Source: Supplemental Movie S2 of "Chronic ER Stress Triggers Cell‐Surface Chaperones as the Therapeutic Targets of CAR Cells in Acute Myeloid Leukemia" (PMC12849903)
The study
The authors look for proteins on the surface of acute myeloid leukaemia (AML) cells that could serve as therapy targets. They engineer the human natural killer line NK92 to carry a chimeric antigen receptor (CAR) directed at HSP90B1, a chaperone normally found in the endoplasmic reticulum, and test these cells against AML cell lines and patient cells.

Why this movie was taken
It follows primary cells from an AML patient in live co-culture with the CAR-NK92 cells. Red is an AF555-conjugated antibody against another chaperone, P4HB, used to mark P4HB-positive AML cells. Green is a caspase-3/7 reagent that reports apoptosis; the CAR construct also carries a GFP marker, so some green may come from the CAR-NK92 cells. Colours are overlaid on what looks like a transmitted-light image. Single panel, 66 frames; scale bar 20 µm. Frame interval, total duration and effector-to-target ratio are not stated for this movie.

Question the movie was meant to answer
What happens over time to the antibody-labelled patient cells in co-culture with the CAR-NK92 cells, and does their caspase-3/7 signal change?

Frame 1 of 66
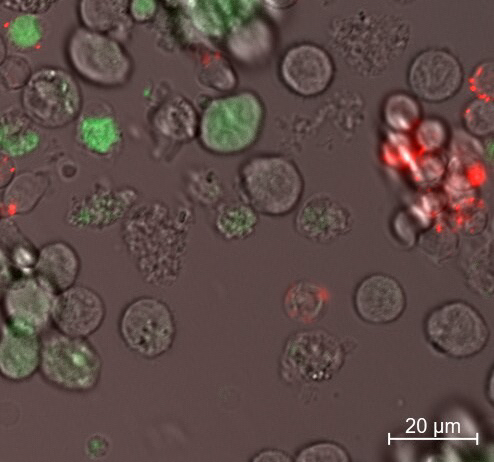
CAR-NK92 killer cells share this culture with primary leukaemia cells from a patient, and the experiment asks whether the killers drive the labelled cells into apoptosis. P4HB and HSP90B1 are normally retained in the endoplasmic reticulum; when HSP90B1 reaches a cell's surface, the CAR can bind it. In NK cells generally, such binding builds a synapse through which perforin and granzymes enter the target and activate caspase-3/7.

The P4HB-positive cells, about 8–9 µm across, mostly sit in one tight clump, with a few scattered singles. The antibody lies in patches around their rims, as expected for surface protein, although antibody cross-linking could add to the patchiness. Most show no clear caspase signal. The larger, smooth cells of 12–14 µm are probably NK92; one glows evenly except for darker internal folds, which suits GFP better than apoptosis, but many have little signal, so identity remains uncertain.

Death is already present: small, compact bodies carry intense caspase/GFP-channel signal, one with P4HB spots at its edge, and granular, collapsed remains lie between intact cells. Whether CAR-NK92 attack or poor survival of the patient cells caused this cannot be told yet. Large cells lie near the clump, but no definite synapse is visible.

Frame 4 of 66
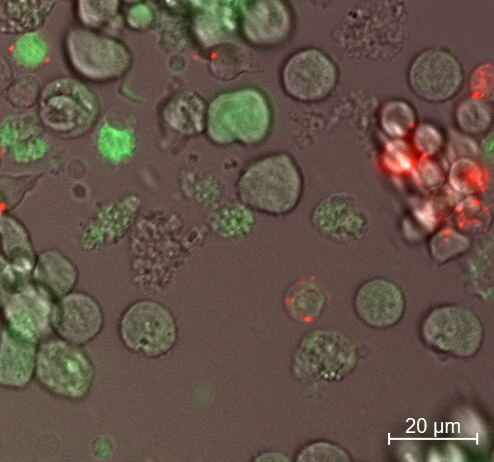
The live cells are crawling and reshaping, but no intact P4HB-positive cell clearly switches on caspase-3/7. The presumed NK92 cells flex: the brightest gains a notch in its margin, and its neighbour turns from rounded to angular. Such cortical remodelling suits probing effectors, though none forms a lasting contact with the patient-cell clump.

Several P4HB-positive cells are polarised, with P4HB spots at one end and a tapered extension at the other, including the one beneath the large aggregate. Actin flow probably sweeps antibody-linked protein into these patches. On the isolated cell, one broad patch gives way to several rim spots, so surface P4HB is mobile or the cell has turned.

The caspase/GFP channel rises faintly in nearly all large cells, remains and surrounding medium, mostly in one step after the first frame. That breadth favours reagent or exposure baseline over synchronous apoptosis; the isolated P4HB-positive cell's faint interior signal is no exception.

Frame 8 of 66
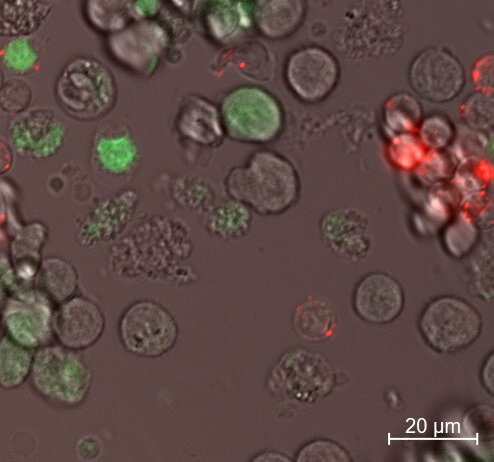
The culture stays motile, and no P4HB-positive cell becomes clearly apoptotic. The patient cells in the clump remain intact and closely packed, shifting against one another while P4HB stays in patches at their rims and contacts. Beneath the large aggregate, the polarised cell draws its P4HB spots into a curved band along a thin extension, as expected if cortical flow carries antibody-bound protein.

The angular presumed NK92 cell pushes out a smooth, broad lobe, with a cleft deepening beside it. Its gradual growth without rising caspase signal suits a pseudopod better than apoptotic blebbing. The brightest cell fills in its notch and rounds up, so its indentation was reversible. Neither cell engages the clump.

The caspase/GFP background falls in one step at the end, in cells and medium together. The isolated P4HB-positive cell loses its faint interior signal too, confirming that this was baseline rather than caspase activation.

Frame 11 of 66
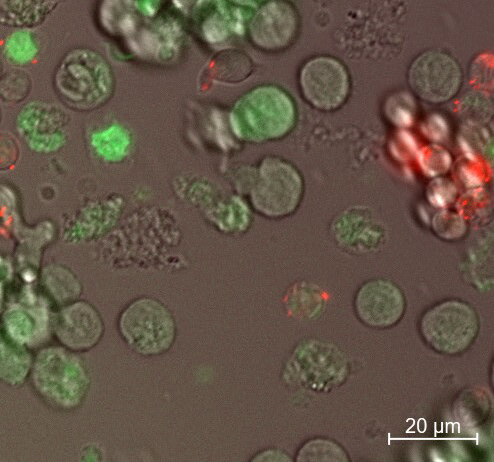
The patient cells keep remodelling their cortex, and still none clearly activates caspase-3/7. The polarised cell beneath the large aggregate now has a rounded body, with its P4HB gathered into a narrow tail and a small point opposite. This resembles the uropod of a crawling leukocyte, where rearward actin flow collects clustered surface proteins, so it strengthens the capping idea. The lowest cell of the clump puts out a pointed protrusion, then withdraws it and rounds up: its cytoskeleton still works. Weaker P4HB on some clump cells probably reflects movement out of focus.

The brightest presumed NK92 cell refolds into two shallow lobes, and its neighbour keeps its broad lobe, now faint and probably flattened. Neither reaches the clump.

The caspase/GFP baseline jumps up again in cells and medium together. The isolated P4HB-positive cell regains its interior signal with that jump; the signal becomes slightly patchy, but remains too weak to call apoptosis.

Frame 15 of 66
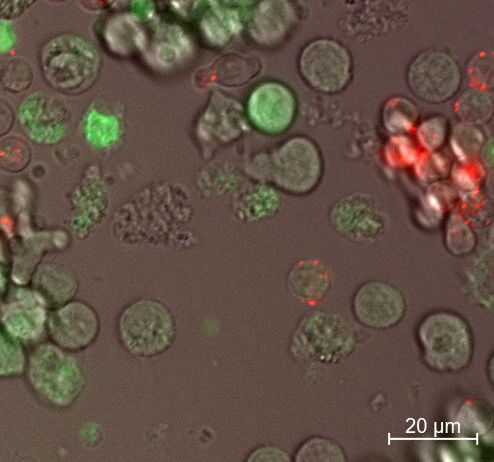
The patient cells remain intact and motile, with no clear caspase-3/7 activation in any of them. The lowest clump cell stretches into a teardrop, its narrow end toward its neighbours and its P4HB mostly on that side; it probably pulls outward against an adhesive tether. The top clump cell extends almost onto a large round neighbour midway, then rounds up and separates, so no lasting synapse forms.

On the isolated cell, the bright P4HB patch travels about a quarter-turn around the rim while spots opposite shift the same way. That coordination favours whole-cell rotation over local diffusion.

The brightest presumed NK92 cell contracts into a smaller sphere beside a spread, pointed cell, without clear caspase intensification: rounding fits better than apoptosis. Its lobed neighbour narrows the lobe into a necked knob, while another large cell develops a notch and scalloped margin. These could be motility or early blebbing; without a caspase rise, the latter is unproven.

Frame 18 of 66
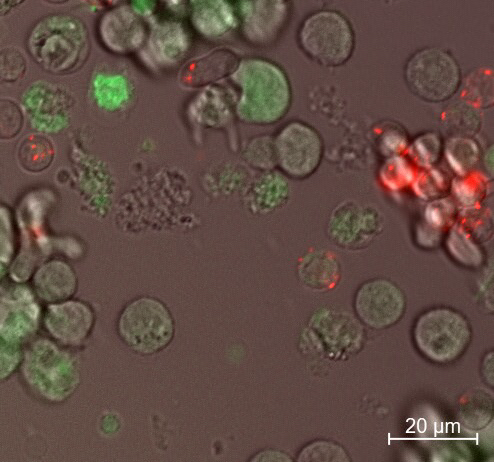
A candidate killer–target contact forms. The brightest presumed NK92 cell abandons its rounded shape, touches the P4HB-positive cell beneath the large aggregate with a point at frame 16, then broadens into a crescent whose hollow face cups the rough, unlabelled spread cell. It still touches both at frame 18, but the rough cell has been its neighbour since the start. This active reshaping with an even glow strengthens the case for a living, GFP-expressing effector.

The touched P4HB-positive cell shortens its tail into a smooth oval, with P4HB still at the end away from the contact. It stays intact without clear caspase signal, so the contact could be a synapse before killing, or only adhesion. The spread cell gathers its body above two thin stalks, probably retracted attachments.

The scalloped large cell becomes round and smooth again, so its notches were reversible and early apoptotic blebbing is now unlikely. The lobed cell keeps its necked knob. In the clump, the lowest cell fills out from teardrop to oval; no cell there clearly activates caspase-3/7.

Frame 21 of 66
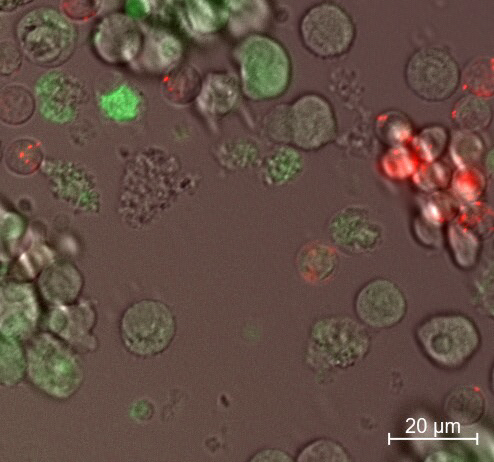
The candidate killer–target contact breaks without a visible kill. The P4HB-positive cell first keeps its oval shape beside the bright presumed NK92 cell, then rounds up and moves away by frame 20, with P4HB still at its far edge and no clear caspase rise. The bright cell shifts toward the large aggregate, and its hollow flattens. The stalked cell now lies between the two, so the contact lasted only about three frames. Either adhesion never matured into a lytic synapse, or a hit was delivered and caspase activation lags; rounding alone cannot decide.

A large cell on the other aggregate roughens one edge, then spreads it into irregular lobes. Without a clear caspase rise, this could be ruffling or early blebbing. The large cell at the opposite side points one way, rounds, then points another, as a probing, motile cell would.

The lowest clump cell again narrows to a teardrop. The isolated cell's P4HB alternates between spots and haze, probably through focus or rotation.

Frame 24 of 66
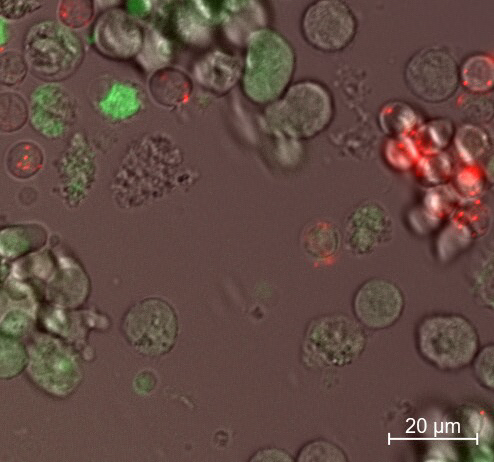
The touched P4HB-positive cell survives this interval without a visible caspase-3/7 response, which weakens the case for a lethal hit, though delayed caspase activation is still possible. Its P4HB cap swings about half-way round the rim, from beside the aggregate to the opposite side. The cell itself stays round, so it is probably rolling rather than rebuilding a tail. The bright presumed NK92 cell bends into a kidney shape between the stalked and lobed cells, but does not re-engage it.

The two caspase-positive remains near the lobed cell blur as they move toward it. Their lost signal therefore reflects leaving focus, not caspase shutdown or demonstrated clearance.

On the other aggregate, the roughened cell's lobes become necked, knob-tipped projections. This favours blebbing over ruffling, possibly early death, yet its caspase signal does not clearly rise.

The isolated cell again gathers P4HB at one pole, partly just beyond its rim, in a thin protrusion or shed membrane. The lowest clump cells blur, probably lifting; none clearly activates caspase.

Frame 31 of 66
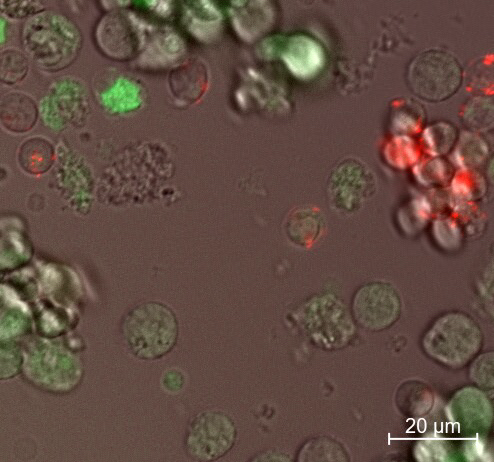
Still no intact P4HB-positive cell clearly activates caspase-3/7, even as the cells change partners. The cell touched earlier points toward the crumpled, formerly stalked cell, then broadens into an oval with P4HB along that side. Reshaping after contact argues further against a prompt lethal hit.

A second P4HB-positive cell emerges beside a strongly glowing presumed NK92 cell at the lower aggregate, then lies just apart from it. Its P4HB patch faces the aggregate it left, suggesting a trailing uropod, though a cap formed at the contact could look the same.

The brightest presumed NK92 cell narrows at one end and rounds at the other, while its lobed neighbour blurs away. Its late brightening accompanies defocus, so caspase activation need not be invoked.

On the left aggregate, the knob-tipped projections thin to strands until one knob remains, and a compact body lies where the smooth cell had been. Its round outline does not return, so retraction or defocus is possible but breakdown is not excluded. The isolated cell shows a rounded interior, about 7 µm across, inside a P4HB-spotted margin. A similar inner outline was glimpsed at frames 8 and 20, so this may be normal structure or old injury rather than new shrinkage; its caspase-channel signal remains near baseline.

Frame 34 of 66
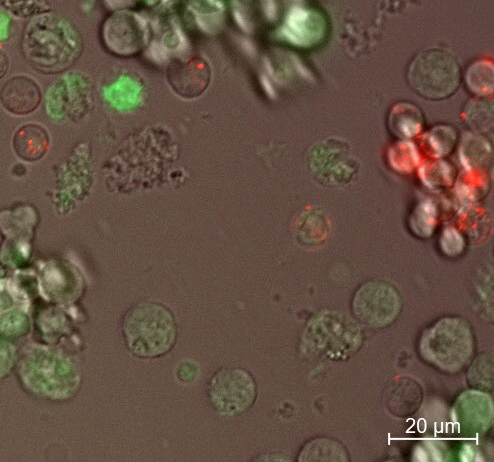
The patient cells still hold out against the CAR-NK92: no intact P4HB-positive cell clearly activates caspase-3/7. The cell touched earlier returns from oval to round against the large aggregate, and its rim crescent of P4HB becomes spots over its face, probably by rolling. The crumpled cell beside it stretches into blurred streaks, perhaps pulled or lifted out of focus.

By the lower aggregate, the second P4HB-positive cell moves slightly away, and its patch gives way to a small spot on the far upper rim. This weakens my uropod reading; rotation or refocusing fits better. On the left aggregate, a second knob reappears beside the compact body, so part of the earlier loss was defocus.

The isolated cell keeps its rounded interior inside a P4HB-spotted margin, with no measurable further shrinkage and no apoptotic rise in its weak signal. A large presumed NK92 cell travels about 11 µm, briefly oval, while its large neighbour barely moves; it could be crawling or drifting, and it meets no P4HB-positive cell. Near the clump, granular remains become notched and move away, suggesting passive disintegration.

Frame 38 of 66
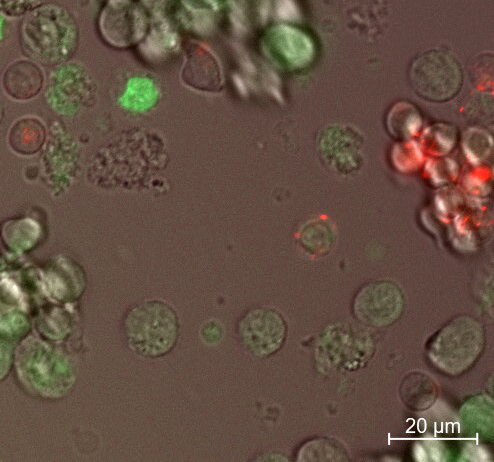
The patient cells stay mechanically active under CAR-NK92 exposure, and still no intact one clearly activates caspase-3/7. The cell touched earlier puts out a brief point at its free end, then narrows toward the large aggregate into a teardrop, with P4HB on the tapered side. This renewed polarity suits a tethered uropod and makes a completed lethal hit less likely. In the clump, one lower cell elongates, then flattens into a curved lobe along its neighbours while the lowest cell packs in, probably through cortical contraction and adhesion.

The isolated cell's rounded interior now lies clearly inside a ring of P4HB spots. Shrinkage away from antibody-bound membrane is possible, but its interior signal only matches that of nearby large cells.

The travelling presumed NK92 cell stays round and moves about 15 µm, while a small caspase/GFP-bright body shifts in much the same direction; this favours drift over crawling. The brightest effector refocuses and dims, supporting defocus as the cause of its earlier brightening.

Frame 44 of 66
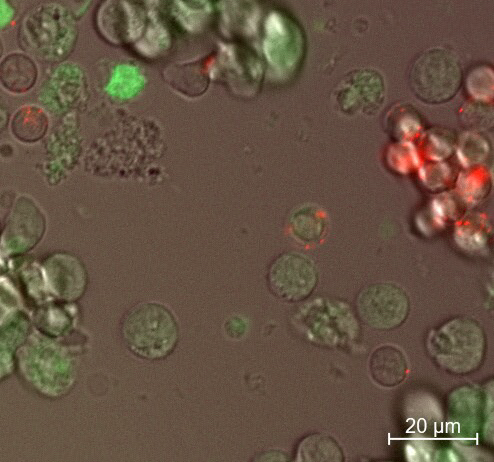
A presumed NK92 cell now comes alongside the isolated P4HB-positive cell, giving a new candidate killer-target pair. It travels about 14 µm over the first few frames, then stays near the target, but a gap of roughly 1–2 µm remains and no synapse is resolved. The small caspase/GFP-bright body takes a different course, so my drift explanation weakens; crawling is plausible, though passive movement would look similar. The target keeps its rounded interior inside the P4HB ring, a state that predates this approach, and its caspase-channel signal does not clearly rise.

Beneath the large aggregate, the crumpled cell presses against the P4HB-positive cell touched earlier. P4HB gathers near their contact, then the body stretches away while that side stays attached. This fits a tethered uropod, although capping at the contact is possible; the cell remains intact and without clear caspase activation.

The second P4HB-positive cell moves about 9 µm from its aggregate with P4HB at its rear, partly reviving the uropod reading, although its round shape also allows rolling.

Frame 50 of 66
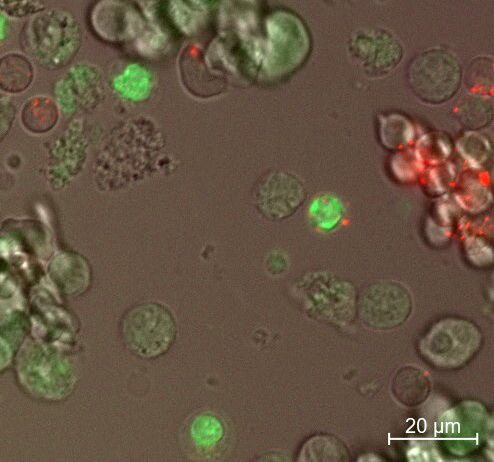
The isolated P4HB-positive cell finally switches on caspase-3/7, the first clear activation in a labelled patient cell. Its interior stays near baseline through frame 48, then brightens sharply at frame 49 and further at 50, while neighbouring cells and medium do not, so this is no baseline step. The signal fills the rounded interior inside the P4HB spots, arguing against effector GFP. Such switch-like onset suits executioner caspases, which amplify one another once triggered.

The presumed NK92 cell circles about a quarter-turn around the target beforehand, round and dim, usually 1–4 µm away and at its widest at frame 48. No synapse is resolved. Delayed CAR-driven killing is plausible, but the rounded interior preceded this approach, so an earlier hit or spontaneous death is possible.

By the lower aggregate, the second P4HB-positive cell swings back and touches a large, angular presumed NK92 cell at frames 48–49. It stays smooth and caspase-negative, and its reversal argues against steady uropod-led migration.

Another caspase/GFP-bright cell enters already positive; its compact core inside a pale envelope suggests a dying cell. The clump shows no clear activation, and the cell touched earlier bends along the large aggregate, still caspase-negative.

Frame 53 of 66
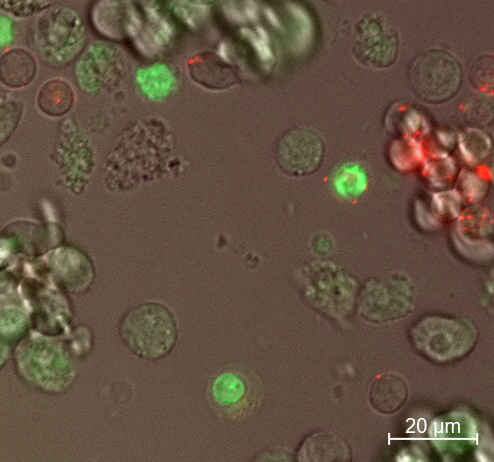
The isolated P4HB-positive cell stays committed to apoptosis: its caspase signal still climbs, and the glow gathers into lobes around a dimmer centre. If the reagent is the common DNA-binding type, this could reflect collapsing chromatin. P4HB spots still ring the interior. The presumed NK92 cell separates slightly, moving about 11 µm to the dying cell's 8 µm the same way along with nearby loose bodies, so drift explains their travel better than pursuit or towing.

The caspase-positive cell with the pale envelope carries P4HB specks in that envelope, so it may be a second dying patient cell, swollen after its membrane failed.

At the lower-left aggregate, a smooth pale balloon about 4 µm across swells on a thin neck without bright caspase signal. Large blebs can precede lytic NK killing in other targets (PMC8323222), but which cell owns this one is unclear.

Beside granular remains, a smooth large cell becomes notched and rough by the end without a caspase rise, through ruffling or early breakdown. The clump stays caspase-negative; its top cell retracts its point. The cell touched earlier straightens, then tapers opposite its P4HB cap, so my tethered-uropod reading no longer fits well.

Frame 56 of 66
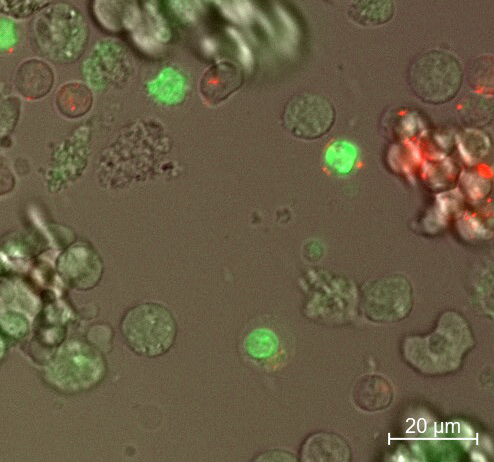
The isolated P4HB-positive cell stays locked in apoptosis while its labelled neighbours still show no clear caspase-3/7 activation. Its signal keeps rising, shifting from a ring to a fuller, lobed pattern, through rotation or continuing nuclear collapse. P4HB spots remain just outside this interior, so labelled membrane still accompanies it. The presumed NK92 cell stays close without a resolved synapse.

The other dying cell travels about 12 µm with its P4HB specks on the same side of its caspase-positive core; shared travel strengthens the case that it is a patient cell. A dead cell thus moves as fast, and along much the same route, as the presumed NK92 cell did on its approach, so that approach needs no crawling.

At the lower-left aggregate, the necked balloon grows to about 5 µm and several pale, smooth spheres follow it, none brightly caspase-positive. This fits membrane ballooning better than apoptotic bodies, though death is unproven.

The patient cell touched earlier withdraws its taper and rounds into a tilted oval as its P4HB cap sweeps onto its face: contraction plus rolling, without death. The roughened large cell smooths again, which argues against early breakdown. Its smooth oval neighbour develops corners and a deep concavity without a caspase rise, fitting cytoskeletal remodelling in a live cell.

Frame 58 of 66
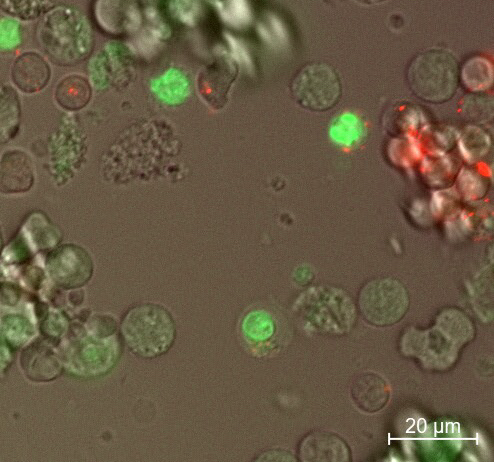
The isolated P4HB-positive cell moves further through apoptosis. Its caspase signal stays intense while the baseline dips slightly around it, and the interior shows distinct rounded lobes, as expected of late nuclear and cytoplasmic condensation. The P4HB spots change position around the rim from frame to frame, so the dying cell is probably tumbling. It and the nearby presumed NK92 cell again shift together, by about 6–7 µm, still without a resolved synapse, so drift remains the simpler reading.

The patient cell touched earlier repolarises: it elongates, bends inward on one side, and draws out a tapered free end with P4HB beside it and at its tip. This partly revives the uropod reading and shows a working cytoskeleton, without caspase activation.

At the lower-left aggregate, the pale balloons line up as a chain of roughly 4 µm spheres, still without bright caspase signal, so membrane is being lost or inflated there by a route the reporter does not flag.

The concave large cell gains a second indentation opposite the first, leaving unequal lobes. Strong cortical contraction fits best; unequal lobes argue against ordinary division, and its flat caspase signal gives no support for apoptosis. The clump remains caspase-negative.

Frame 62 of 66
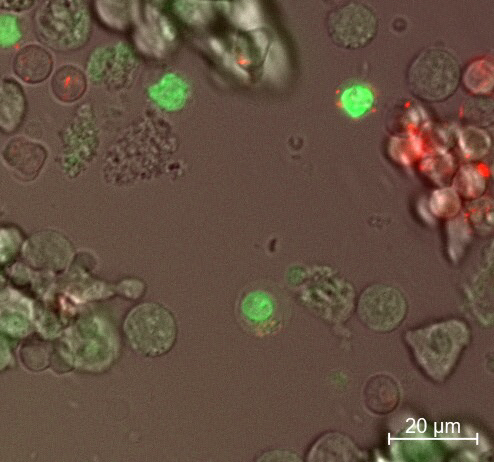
The isolated P4HB-positive cell holds as one compact apoptotic body: its lobes become harder to separate, but the strongly caspase-3/7-positive region stays about 7.5 µm across, with P4HB spots just outside. Rotation, and a signal near the display limit, could hide the lobes, so further condensation is not shown; nothing detaches as apoptotic bodies. The presumed NK92 cell moves about 16 µm, roughly twice as far as the dying cell, and leaves it behind, so shared drift no longer explains all its travel. Departure suits an effector after killing, but equally one that never engaged.

The patient cell touched earlier withdraws its tapered end and slides onto the large aggregate with its P4HB spot, still caspase-negative. The lowest clump cell stretches away from its neighbours, probably still anchored to them.

The constricted large cell fills in its indentations and spreads into a triangle, confirming reversible contraction in a living cell. At the lower-left aggregate, a long, knob-tipped extension emerges beside newly visible P4HB spots; its thin neck suits a trailing or tethered cell, though its owner is unclear and a bleb remains possible.

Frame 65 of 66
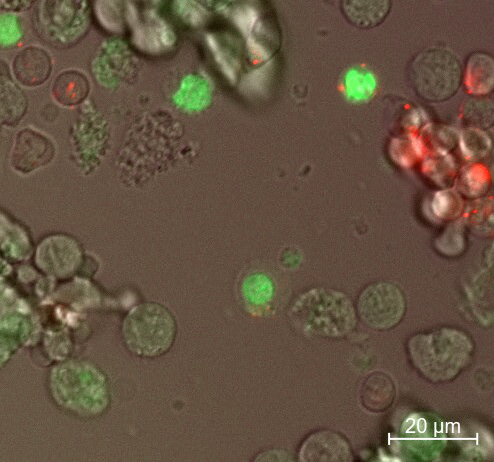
The isolated P4HB-positive cell remains a late apoptotic body: its caspase-3/7 signal stays intense, P4HB spots persist at its rim, and distinct lobes are visible again, probably because tumbling had hidden them. The other dying cell keeps its caspase-positive core and pale envelope.

At the lower-left aggregate, a large presumed NK92 cell slides out between frames 63 and 64, moves about 10 µm and comes into focus as an oval. Its moderate, patchy signal could be GFP or the reporter, and the smooth, whole outline gives no sign of death. The cells it leaves rearrange, suggesting that adhesion released or tension relaxed. The knob-tipped extension above them meets a round, granular neighbour, which does not visibly respond.

The lowest clump cell gathers its body into a rounded end on a narrow neck, strengthening the tether idea. The triangular cell retracts its corners into a scalloped, rounder shape, remodelling again without a caspase rise. The clump and the patient cell touched earlier stay caspase-negative, so visible killing remains limited and unattributed.

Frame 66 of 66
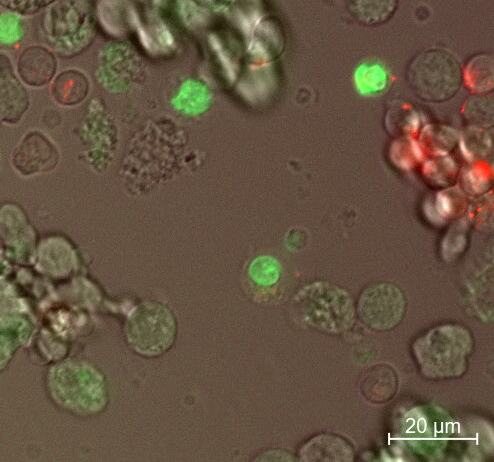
The movie ends with the clumped patient cells still alive and caspase-3/7-negative, while the isolated P4HB-positive cell stays an intense apoptotic body. Its outline turns angular and its most obvious P4HB spot now lies on the opposite side, just beyond the caspase-positive interior. Tumbling explains this best, though membrane shedding is possible. The other dying cell moves about 4–5 µm and keeps P4HB specks on the same side of its envelope, so core and envelope still travel as one unit.

The top clump cell shows a smooth, rounded lobe with P4HB at its edge, through spreading or refocusing. The lowest clump cell lengthens and narrows on its neck, still tethered. The scalloped large cell reshapes its corners again without a caspase rise.

Across the movie, one labelled patient cell visibly activates caspase-3/7, with no resolved synapse beforehand. CAR-driven killing is therefore plausible but unproven; an untreated or non-CAR NK92 co-culture would be needed to separate it from spontaneous death.

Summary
CAR-NK92 cells that recognise HSP90B1 on a target should form a synapse and deliver perforin and granzymes, which trigger caspase-3/7. NK92 cells can also kill through death receptors, and in HeLa targets caspase-3 activity follows granzyme B by about 6 minutes (PMC6092488). Frame interval is unknown, so times here are frame numbers.

From frame 1, P4HB-positive patient cells sit mostly in a clump, with P4HB in patches at their rims and a few dead cells already among them. Presumed NK92 cells reshape continually, and the brightest touches a P4HB-positive cell at frames 16–18. They are apart by frame 20, and the patient cell keeps rolling and repolarising, still caspase-negative when last followed. A second P4HB-positive cell touches a large presumed NK92 cell at frames 48–49, also without caspase activation.

The isolated P4HB-positive cell shows a rounded interior inside its P4HB ring, glimpsed by frame 8 and steady from about frame 28. A presumed NK92 cell comes alongside by frame 44 but stays about 1–4 µm away. Caspase signal rises sharply at frame 49, climbs to about frame 59 and stays intense to frame 66, with a lobed interior about 7.5 µm across. Another cell with P4HB specks enters at frame 47, already dying. The visible clump cells show no clear activation. At the lower-left aggregate, an unlabelled cell blebs from frame 19 and pale balloons of 4–5 µm swell at frames 52–58 without bright caspase signal, so lytic damage is possible but unproven.

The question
The movie answers this partly. Caspase-3/7 clearly switches on in one intact P4HB-positive cell: it is near baseline through frame 48, bright at 49 and still intense at 66. Its neighbours do not brighten with it, and the signal fills its own interior inside the P4HB spots, so neither baseline change nor effector GFP explains it. Most labelled cells, including the clump, keep their integrity and remain caspase-negative to frame 66, and two show no activation after direct contact with presumed NK92 cells.

The movie does not show that the CAR caused this death. No synapse is resolved, and a dead cell later travels the same route as fast as the presumed NK92 cell did, so its approach may have been drift. The rounded interior came first, some cells were dead at frame 1, and there is no control without the CAR. By contrast, in the companion movie of an AML cell line, a labelled target stays pressed to a glowing presumed effector before, during and after its caspase rise.

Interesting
1. The isolated cell's interior, about 7 µm across, looks separate from its P4HB ring well before caspase activation and does not measurably shrink further. This could be normal structure, or injury from a hit before recording. I am moderately sure of the order but unsure of the cause. Volume, calcium and membrane-integrity dyes, with granzyme or caspase inhibitors, would separate these.

2. The clump stays caspase-negative while an isolated cell dies. Packing might shield cells, or effectors simply did not reach them; with one death, confidence is low. Comparing death per effector contact in dispersed and clumped cells, with and without the CAR, would test it.

3. P4HB forms mobile caps on living cells, and remains as rim spots through apoptosis. Caps could be uropods or antibody-induced clusters. Because ER P4HB should label if antibody enters, the unlabelled interior hints that the membrane stays sealed. The caps are clear, but both interpretations are tentative. Monovalent Fab labelling, actin inhibitors and a viability dye would test them.

